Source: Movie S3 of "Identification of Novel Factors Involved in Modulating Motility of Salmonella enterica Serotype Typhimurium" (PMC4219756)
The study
The authors screen a library of 1023 targeted single-gene deletion mutants of Salmonella Typhimurium ATCC14028 on swimming agar (0.3%) and swarming agar (0.6%, LB with 0.5% glucose), scoring how far each strain spreads from where it was inoculated compared with wild type.

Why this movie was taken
It is one of three microscope movies of swarming; the other two show wild type and a fimZ deletion mutant. This one shows a strain with the gene STM1630 deleted. Single greyscale panel, 348 by 260 pixels, 101 frames; no fluorescent marker is mentioned, and the exact type of light microscopy is not stated. The original file name, STM1630_400x_6h, suggests 400x magnification and about 6 h after inoculation, but this is not spelled out. Screening plates were kept at 37°C; the temperature during filming is not given. Frame interval, total duration and scale are not given, and no clock or scale bar is visible in the frames supplied.

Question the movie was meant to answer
How do the bacteria of this mutant behave on swarming agar, and how does the area they occupy in the field change, if at all, over the recording?

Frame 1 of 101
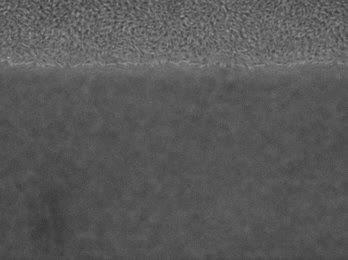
The system is a colony of *Salmonella* Typhimurium lacking STM1630, growing across soft, glucose-rich agar. In wild-type *Salmonella* studied elsewhere, swarming cells live in a thin fluid film drawn from the agar. Flagellar motors spin helical filaments into bundles that push the rods past one another, while growth supplies more cells and lipopolysaccharide helps keep the surface wet. The colony spreads when its fluid boundary moves outward, because a lone cell on drier agar is held by surface tension and friction. The thrust of the crowd can push that boundary, but so can water drawn up as cells ferment sugar: *Salmonella* without flagellar filaments still spreads on LB agar with 0.5% glucose (PMC12632270). The movie tests whether losing STM1630 changes the collective movement or the advance of the edge.

At this moment the mutant has formed a dense, continuous population with a nearly straight front. Short rods crowd together behind it in varied orientations, while the agar ahead shows no recognisable cells. Along the rim, many rods lie lengthwise against the boundary in a thin, broken row. The edge of the liquid film probably traps and aligns them there, although crowding from behind could do the same. A single frame cannot show whether the cells are swimming, being pushed by growth, or stationary, so the deletion's effect is still open. What comes next should separate motion within the crowd from advance of the front.

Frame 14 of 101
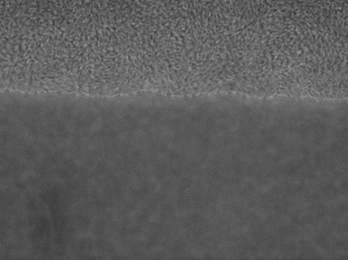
The mutant swarm is expanding: its front moves onto bare agar steadily, by roughly four or five cell lengths, and the colony goes from about a quarter to just over a third of the field. The mottled surface of the agar ahead stays in place, so the colony itself is advancing. Losing STM1630 therefore does not abolish spreading, though without a time scale the absolute speed cannot be judged.

The crowd stays closely packed as it spreads, and the rods' arrangement differs at each sampled moment, with no neighbour groups I can follow. That favours flagella-driven swimming and mixing over growth alone, which should carry neighbours along together, but long gaps between frames could also hide slower rearrangement. The rim advances unevenly, with shallow bulges that shift and even out. Rods lying along it recur at each new position, consistent with a moving fluid boundary that holds cells in. The collective pressure of the cells, or fluid drawn from the agar beneath them, could be pushing it outward.

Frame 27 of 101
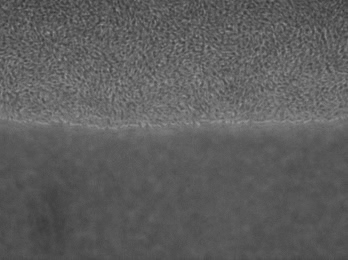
The STM1630 mutant keeps swarming outward at much the same average rate per frame as before, gaining roughly another four cell lengths, and the colony now covers just under half the field. The newly covered agar is immediately as crowded as the older area, so cells must be supplied as fast as the front moves, either arriving from deeper in the colony or dividing locally. The stretch that led earlier now lags, while a broad bulge elsewhere has moved ahead. Local pushes probably move the boundary, and surface tension in the shared film would then level it. No rod is seen leaving the rim alone.

One pair of consecutive frames, 22 and 23, catches the cells moving. The front barely shifts between them, probably because less time passed than usual, though a brief stall is possible. The rods lining the rim and those two or three cell lengths behind it stay almost where they were, while beyond about seven cell lengths the arrangement is largely new. The deeper cells therefore move past one another much faster than the front advances, which growth could hardly do and which swimming explains well. The rim cells are much less mobile, probably because the fluid edge and their neighbours trap them.

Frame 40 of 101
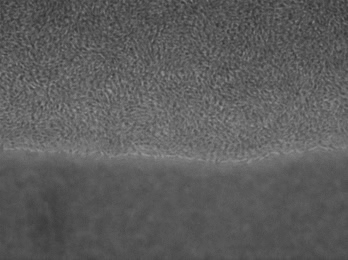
The mutant swarm keeps expanding at about its earlier rate per frame, again by some four or five cell lengths, and now covers nearly 60% of the field. The rim has become less even. The leading bulge first shifts along the front, then one stretch outruns its neighbours on both sides and becomes the most pronounced bulge so far, while the flanks also continue forward.

Just behind this bulge, many rods lean toward the boundary, while other rods still line the rim itself. Rods behind one of the lagging stretches lean just as much, so cells swimming together toward the edge are not a sufficient explanation for the bulge. Wetter or smoother agar there, or extra fluid beneath the cells, could also explain it. The crowd stays densely packed right up to the rim, so the advance is not thinning it. No rods are seen ahead of the shared edge, so this remains collective spreading rather than escape by single cells.

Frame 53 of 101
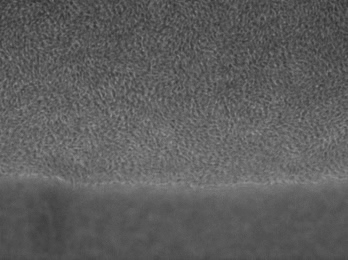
The mutant swarm keeps advancing at about its earlier rate per frame, again by some four cell lengths, and now covers about 70% of the field. It is also levelling its rim. The leading bulge slows at first while a lagging flank catches up, leaving that stretch much straighter as the whole front moves on. This supports the earlier idea that surface tension resists outward bulges, although cells and fluid moving sideways into the lagging stretch could do the same.

The lean of rods toward the boundary behind the former bulge does not persist, so it was probably a passing arrangement rather than a stable organisation of the edge. At the other flank, a small step forms in the rim, about one cell length deep. Locally weaker pushing, or agar that resists wetting, may hold the fluid edge back there; the dark patch beside it belongs to the optics, so it is not an obstacle. The population stays dense behind the rim, with no rods seen ahead of it.

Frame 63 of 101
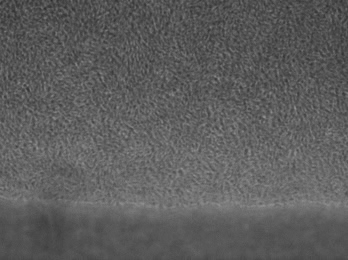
The mutant swarm keeps advancing at about its earlier rate per frame. It gains roughly three cell lengths over this shorter interval and now covers nearly 80% of the field. The small step in the rim closes within about five frames as the recessed stretch catches up, so whatever held the fluid edge back there acted only briefly. That flank still trails the middle by somewhat less than a cell length at the end.

The opposite flank gains slightly more ground than the middle, straightening the front on that side. Shallow scallops come and go along the rim meanwhile, consistent with changing local pushes by cells being smoothed by surface tension. The rods keep changing arrangement and stay packed up to the edge, so swarming without STM1630 shows no sign of slowing here.

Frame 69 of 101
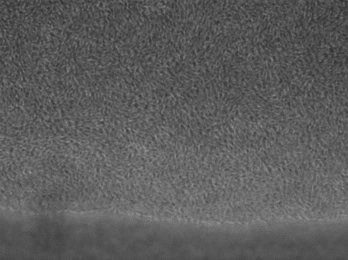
The mutant swarm is still spreading at about its earlier average rate per frame. It gains roughly two cell lengths over this short interval and now covers a little over 80% of the field. The advance becomes uneven near the end: after the rim has moved forward fairly evenly, one broad stretch surges by nearly two cell lengths within three frames, while the flank that was already trailing barely moves, leaving a bulge beside a shallow recess. Local pressure from swimming cells or fluid could drive this surge.

Between consecutive frames the front moves only about a third of a cell length on average, yet the rods' arrangement is already different. A short-lived group of parallel rods, for example, is gone one frame later. Growth alone should not reshuffle neighbours so much during so small an advance, which strengthens the case for active, probably flagella-driven, mixing without STM1630.

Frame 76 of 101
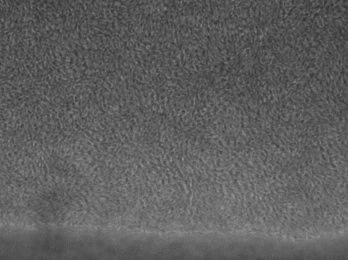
The mutant swarm keeps pushing outward at about its earlier average rate per frame, gaining roughly two cell lengths and covering nearly 90% of the field. The lead again passes along the rim. The broad bulge slows while the trailing flank catches up, so the recess becomes shallower without closing: that flank still lies about one and a half cell lengths behind the middle. A narrower bulge then grows on the opposite flank. The former bulge loses its lead within a few frames, so nothing lasting in the agar needs to explain it. Changing local pushes smoothed by surface tension fit better, although fluid flowing sideways within the film could also fill the recess.

Many rods behind the middle of the front now point toward it, yet that stretch gains the least ground overall, so cell orientation at one moment does not reliably predict where the rim surges. The crowd stays dense and keeps rearranging, with no lone cells seen ahead.

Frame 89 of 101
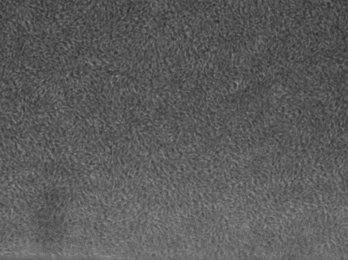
The mutant swarm has now taken nearly the whole field, and its front is leaving view at about its earlier rate per frame. On the trailing flank, where the rim can still be followed, it gains roughly another four or five cell lengths. The opposite flank leaves first and the middle follows, so only a thin strip of agar remains uncovered on the trailing side. That side lags by about two cell lengths but keeps pace, suggesting a lasting tilt of the front rather than an obstacle.

From here, occupied area will level off because the field is full, which says nothing about whether swarming has stopped. Behind the rim, cells stay densely packed, and brief parallel groups form and vanish between samples without thinning the older region. Losing STM1630 has therefore left both sustained spreading and apparent mixing in place, though any change in speed needs the wild-type comparison.

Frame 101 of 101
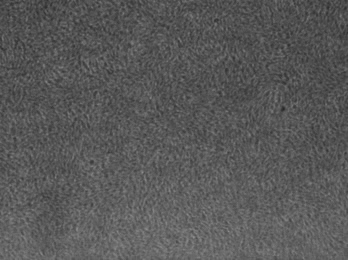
The mutant swarm now fills the whole field, with the last strip of agar on the trailing flank covered early in this interval as the front passes out of view. The covered area can rise no further here, so the plateau reflects the field's limit, not arrested swarming.

Behind the departed front, the rods remain tightly packed and keep rearranging. Small parallel groups, some bent into arcs, appear in different places and are not recognisable a couple of frames later. This fits continued flagella-driven mixing well behind the rim, probably with neighbours aligning by collision and shared fluid flow, although individual cells cannot be tracked. A few small dark points stay in place throughout while the rods around them reshuffle; these are probably particles, bubbles or cells stuck to the surface, not members of the moving crowd.

Overall, cells lacking STM1630 spread collectively from about a quarter of the field to all of it, at a fairly steady average rate per frame. STM1630 is therefore not essential for spreading here. The mutant's front gains about six times as much ground per frame as the wild type's in its companion movie, which points to faster swarming if the frame intervals match.

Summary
Swarming *Salmonella* are known from other work to move as a crowd in a shared fluid film, driven by flagella and supplied by growth. Here the STM1630 deletion mutant spread as such a crowd throughout. At frame 1, a dense population of rods covered about a quarter of the field, with rods lying lengthwise along a nearly straight rim. The front then advanced at a nearly constant average rate, about a third of a cell length per frame, covering just under half the field by frame 27, nearly 80% by frame 63 and nearly 90% by frame 76. By frame 89 only a thin strip of agar remained, and by frame 101 the field was full.

New ground was crowded as soon as it was covered, and no lone cells were seen ahead. Bulges formed and levelled as the lead passed along the rim, probably through local pushes smoothed by surface tension. Behind it, rods rearranged continually. Between frames 22 and 23 the front and rim rods barely moved while deeper rods were reshuffled, which strongly favours active swimming over growth alone. Real elapsed times are unknown.

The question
The mutant swarms as a dense, cohesive crowd, and its occupied area rises almost linearly per frame from about 25% to 100% of the field. Frames 1, 27, 63 and 76 show the rise. After about frame 89 the field is essentially full, so the plateau does not show arrest.

In the companion movies of the same length, the wild type goes only from about 31% to 44% of the field and the fimZ mutant from about 22% to 46%. Per frame, the STM1630 mutant's front advances about six times as far as the wild type's and over three times as far as the fimZ mutant's. If the frame intervals match, which is not stated, losing STM1630 makes this front faster. Each strain is shown once, so differences in agar wetness or colony age could contribute. Single cells cannot be tracked through the movie and flagella are not visible. Front advance alone does not prove flagellar drive, because filamentless *Salmonella* also spreads on glucose agar (PMC12632270); the mixing behind the front is the better evidence.

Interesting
First, rods repeatedly line the advancing rim while those behind vary in orientation. Part of the rim row is recognisable one frame later, but it is mostly replaced within a few frames, so the same cells probably do not stay there for long. The rim is also the least mobile zone between frames 22 and 23. The fluid edge may trap and reorient arriving cells, but this cause is uncertain. Fluorescently labelling a few cells and measuring how long they stay at the rim would test it.

Second, cells pointing toward the front do not predict where it surges: around frame 76 the middle had many such rods but gained least, and across the movie orientation behind a stretch is unrelated to its next advance. Fluid pressure may matter more. I am fairly confident of the mismatch, not of the cause. Tracer particles with simultaneous flow and rim measurements, in mutant and wild type, could test it.

Third, small dark points appear in the older crowd, from none at first to about seven by the end, and each stays in place while rods around it reshuffle. They could be cells stuck to the agar, tiny bubbles or debris; cells swimming with the crowd would not stay put. My confidence in their nature is low. Confocal stacks of labelled cells would tell.

